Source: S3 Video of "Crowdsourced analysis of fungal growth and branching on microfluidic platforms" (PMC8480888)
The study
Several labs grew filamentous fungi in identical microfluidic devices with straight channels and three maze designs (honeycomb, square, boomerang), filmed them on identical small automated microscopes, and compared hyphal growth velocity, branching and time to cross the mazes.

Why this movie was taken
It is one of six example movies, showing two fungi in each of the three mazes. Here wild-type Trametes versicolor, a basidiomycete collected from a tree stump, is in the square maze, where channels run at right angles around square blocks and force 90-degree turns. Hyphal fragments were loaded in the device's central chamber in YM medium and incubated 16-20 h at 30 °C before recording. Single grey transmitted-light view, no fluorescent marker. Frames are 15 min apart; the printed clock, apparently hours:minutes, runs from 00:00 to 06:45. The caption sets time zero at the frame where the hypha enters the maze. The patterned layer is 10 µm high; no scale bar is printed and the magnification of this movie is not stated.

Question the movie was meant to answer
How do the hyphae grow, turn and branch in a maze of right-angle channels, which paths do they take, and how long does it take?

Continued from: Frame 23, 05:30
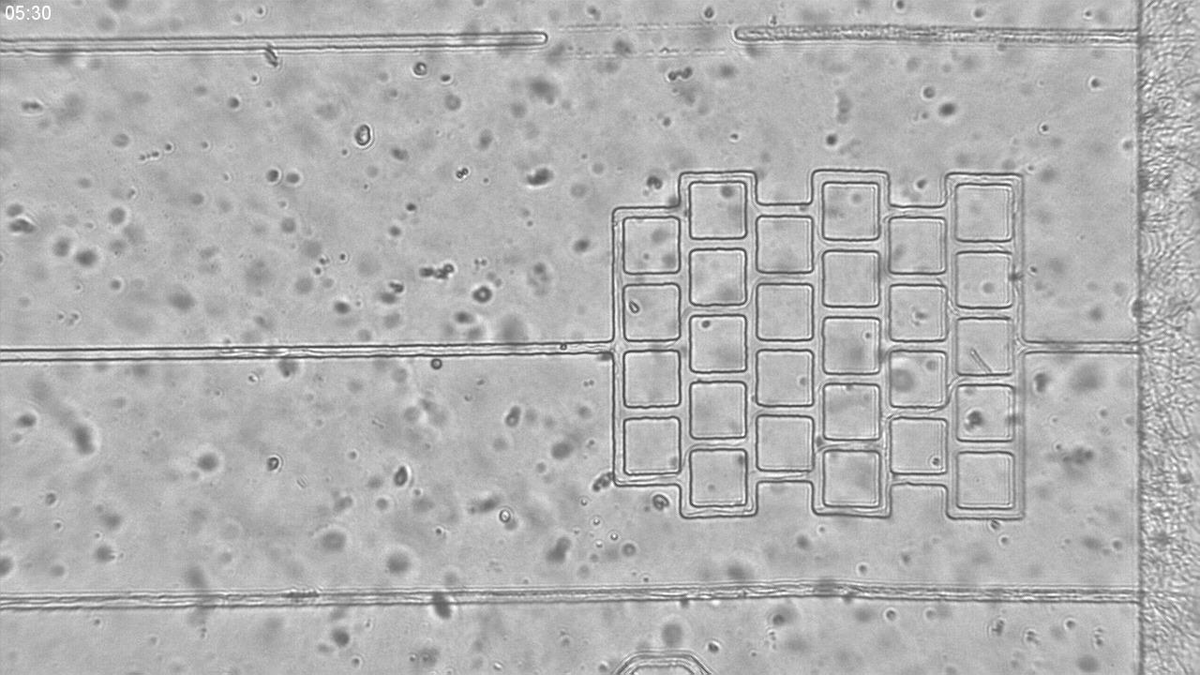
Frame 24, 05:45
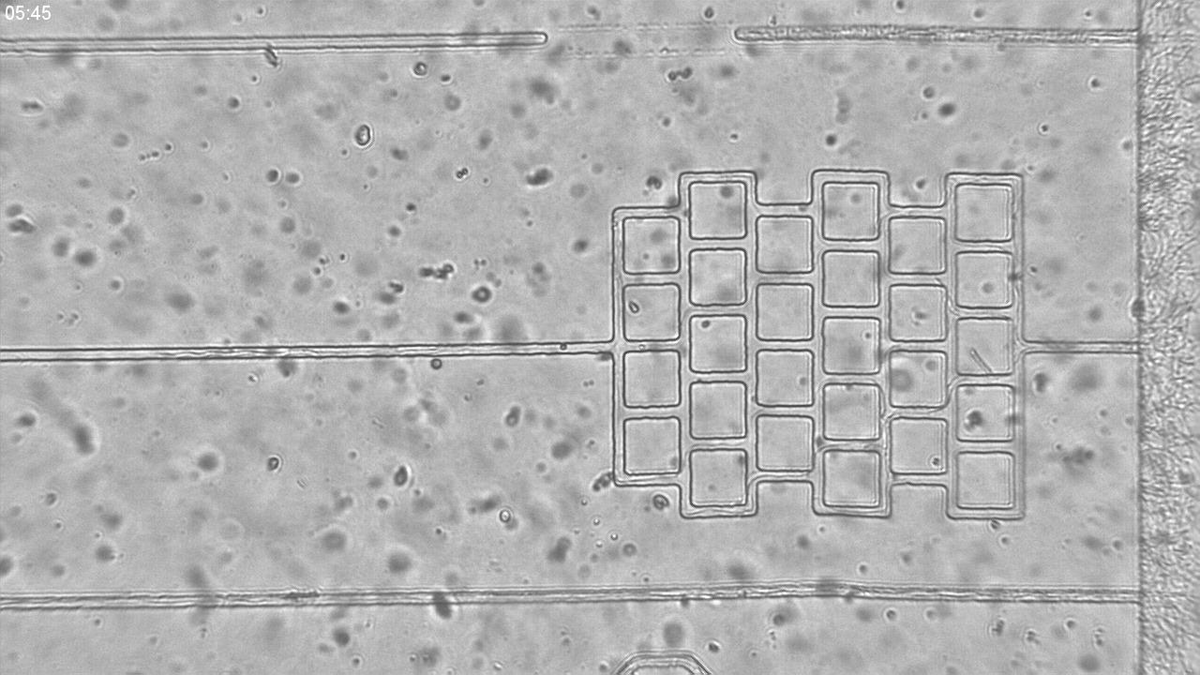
Trametes is still extending at its front and filling in behind, and one later hypha has departed from the leaders' outward course. On the lower arm's old route, the hypha waiting at the end of the second-row passage turned inward along the cross-channel and around a third-row block, gaining about one block width in 15 minutes. The older path continues the other way, so this is a branch, or a follower whose apex took the opposite turn. The leaders' heading thus does not bind the whole mycelium, and diverging tips can reach passages the pioneers skipped.

The follower ahead of it keeps to the old route and is rounding toward the penultimate row's edge passage. In the first-row passage near the outer channel, the new hypha has crossed almost to the next cross-channel. A further hypha is thickening the outer-channel pioneer's route through the second row's edge passage. That pioneer has now nearly crossed the last row and is close to the final cross-channel.

In the exit channel the leading apex advanced by another block width or slightly less, and the second front moved along behind it. The side branch at the third row's far corner gained almost nothing, probably held by the wall.

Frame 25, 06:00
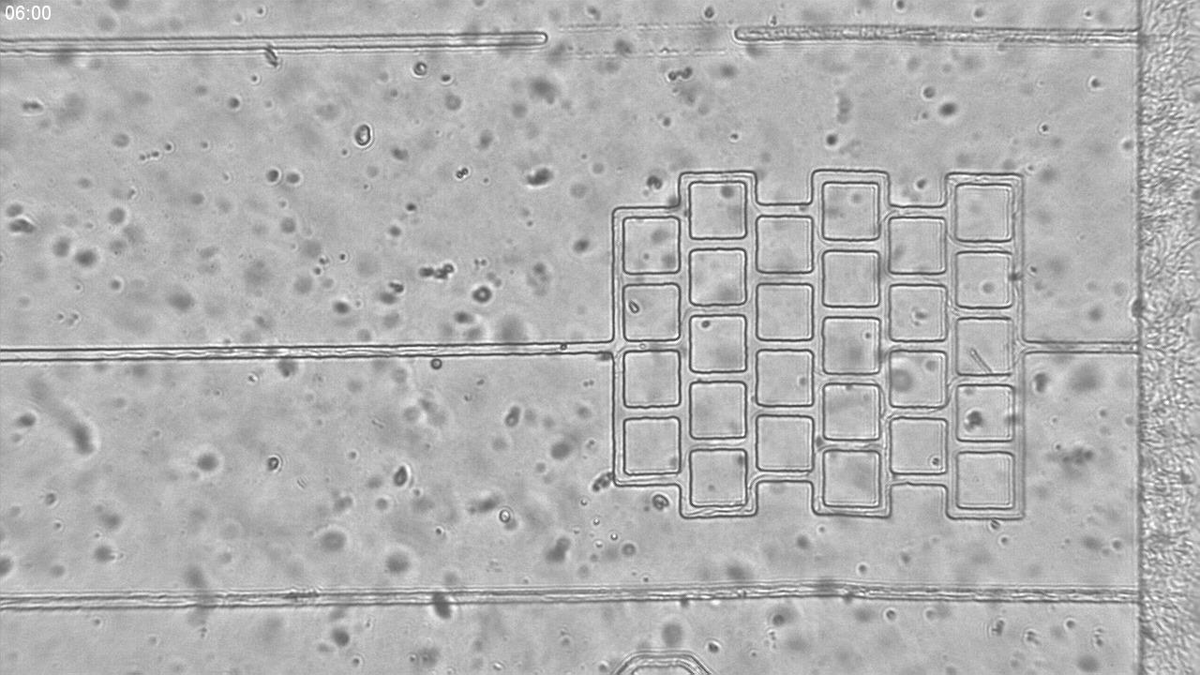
A later Trametes hypha is opening another route near the maze edge: having crossed the first-row passage beside the outer channel, it curved outward around the block corner into the next cross-channel. It peeled off from growth along the outer channel, so it is a follower or a branch of that line, but which of these stays hidden where walls overlap. Its outward turn repeats the leaders' early choice. On the lower side, meanwhile, the inward-turning hypha has crossed the third row on its own heading. Each apex seems to keep its own diagonal.

The outer-channel pioneer has reached the final cross-channel opposite the exit and bends toward the lower side there, among older hyphae. Another tip follows its path and is turning around the third-row corner. On the lower route, the follower has crossed most of the penultimate row's edge passage, and yet another hypha has entered the first-row passage behind it.

The exit leader again gained a little under one block width, with the second front behind it. The side branch in the third row's far corner thickens in place, as though its apex were working against the wall without finding a way on.

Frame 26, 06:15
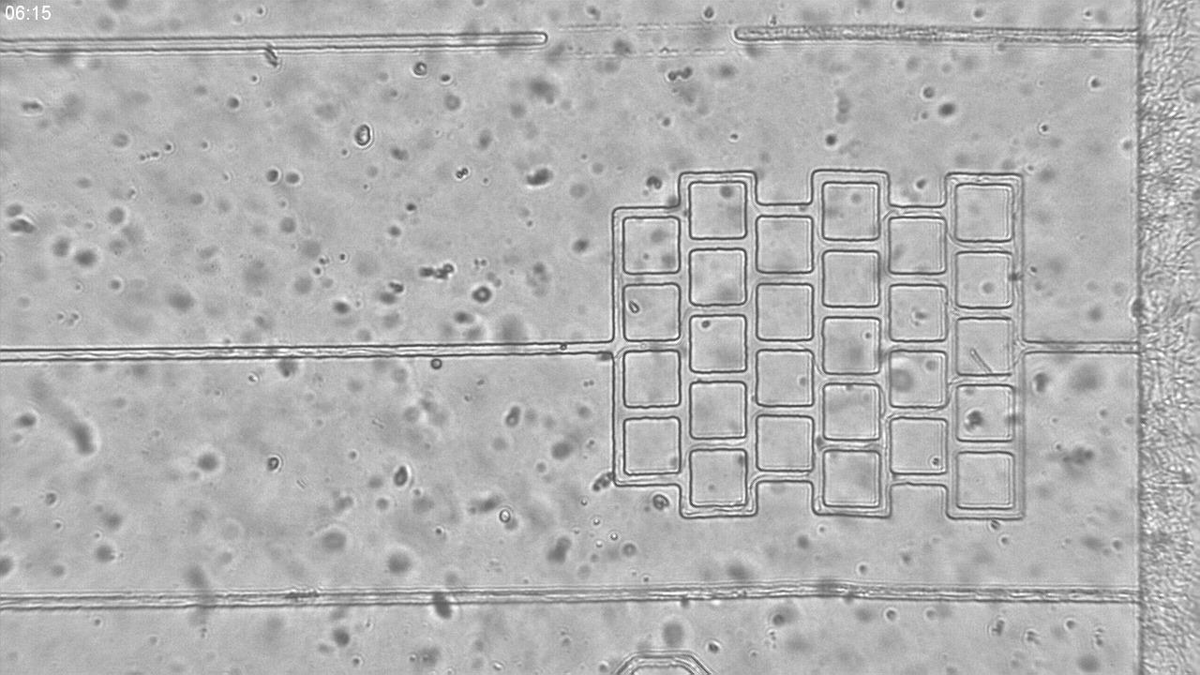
Trametes keeps advancing on several fronts at once, including deep in the lattice. The inward-turning hypha on the lower side left its third-row passage, turned the same way again and is just entering the fourth row, so it too holds a diagonal heading. The hypha that turned outward near the upper edge is now moving along the second row's edge passage, where it thickens an occupied path. On the lower side, the follower has reached the far end of the penultimate row's edge passage, where its predecessor was once held. Behind it, the latest hypha has crossed the first-row passage.

In the exit channel the leading apex gained about one block width again and is nearing the end of the visible channel, so many new tips have not obviously starved it. The second front also moved on.

Not every apex is moving. The side branch in the third row's far corner and the outer-channel pioneer opposite the exit gained nothing visible, the first against a wall, the second among older hyphae. The slow hypha on the upper leader's route gained only a small fraction of a block width. Local obstruction fits the first two better than a general shortage of supply, though supply cannot be seen here.

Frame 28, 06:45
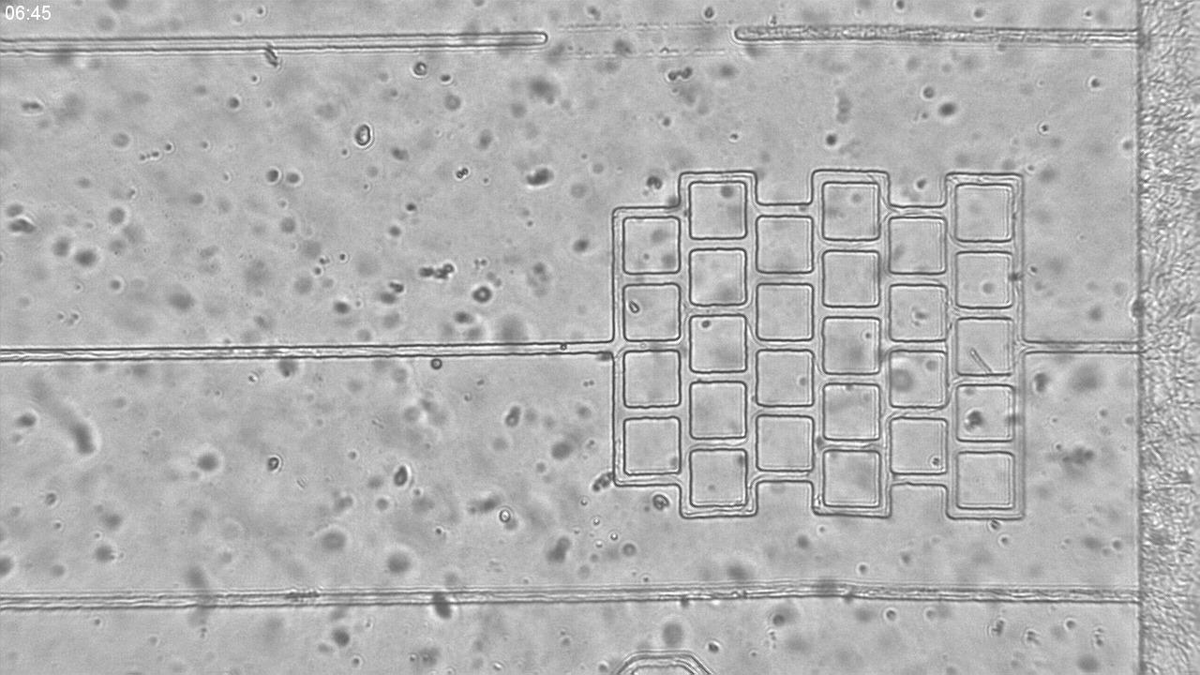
Trametes ends the recording still exploring. The leading hypha has reached the limit of the visible exit channel by 06:45, and the second front is following along it. The inward-turning hypha on the lower side crossed the fourth row and rounded into the next cross-channel, probably joining a passage the outer-channel pioneer already uses. Near the upper edge, the outward-turning hypha left the second row and bent outward again around the third-row block, while its neighbour took the inward route from the same junction. A new apex, probably a lateral branch, also left the pioneer's bend near the last row and is curving outward.

Behind the first block, the latest hypha turned inward along the cross-channel and by 06:45 nearly links the two old arms. Whether it fuses with them cannot be seen; such fusion would turn a branching tree into a network. The side branch in the third row's far corner only grew denser, more than an hour after reaching it.

Over the movie, apices repeatedly kept one diagonal heading until a wall or corner changed it. The upper leader crossed to the exit by 04:00 and the lower reached it by 04:45. Extension in the exit matched the early pace, so the colony added fronts without visibly slowing its leader for most of that run.

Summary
Trametes versicolor explores by extending walled hyphae at their tips, while branches and followers add new fronts behind. One hypha was in the lead-in at 00:00, growth reached the square lattice by 00:30, and by 00:45 two arms passed either side of the first block. Until the boundary stopped them, both stepped diagonally outward in mirror image; the upper arm gained about one block width per 15 minutes and the lower often less. The upper leader met the last row's far corner by 03:00, paused for about half an hour, entered the exit mouth at 04:00 and ran down the exit channel to the limit of view by 06:45. The lower leader paused at its own corner around 03:30-03:45 and reached the exit by 04:45, and a second front followed in the exit channel. From 03:00 a hypha from the upper arm's second junction crossed the lattice diagonally toward the lower side. The outer-channel hypha (from 02:00) was turned inward at the boundary and crossed toward the exit by 06:00. From 04:00 more followers and branches retraced old routes or opened new ones. Meanwhile chamber hyphae went from scattered to a dense mat by about 04:15.

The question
The movie answers paths and timing well. The first apex reached the exit four hours after the clock's zero, about three and a half hours after growth was first seen in the lattice; the second needed about 45 minutes more. The early upper leader and the exit-channel hypha both extended at about one block width per 15 minutes. A hypha in the neighbouring straight channel gained about three quarters of that, so ordinary right-angle turns did not make the maze leader slower; boundary corners did. Apices kept diagonal headings outward, inward or across the midline, and shared occupied passages. That fits directional memory better than avoidance, although corner-guided sliding could contribute. Branching is partly answered: a fork formed at the lead-in mouth and new hyphae arose at junctions and bends, but overlapping walls often leave branch and follower indistinguishable. Wall-triggered branching is suggested by kinked or doubled outlines at corners, not proven.

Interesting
1. Apices that ran head-on into boundary corners paused for about 15-30 minutes, and one was held from 05:30 to the end, whereas junctions slowed the upper leader little. In Neurospora, oblique contact preserves the Spitzenkörper while near-orthogonal contact collapses it and splits the tip [PMC6613077]. The same may happen here; I am sure of the pauses and unsure of the cause. A labelled Spitzenkörper imaged every few seconds at such corners would test it.

2. The hypha starting at the upper arm's second junction took the opposite diagonal and crossed the midline, and the outer-channel hypha shared a passage with the upper leader by 04:15. An apex may keep whatever heading it is given at its start or last forced turn, or block corners may simply guide tips diagonally. The paths are clear. Mazes with blocks offset differently would separate the two.

3. The exit leader kept its pace for more than two hours while many new fronts appeared. It may live largely on its own apical region: single apical compartments of the basidiomycete Schizophyllum commune can sustain their own growth [PMC7138781]. Medium in the channels could also feed every tip equally. Severing the hypha behind the leader with a laser, and varying the medium, would tell these apart.

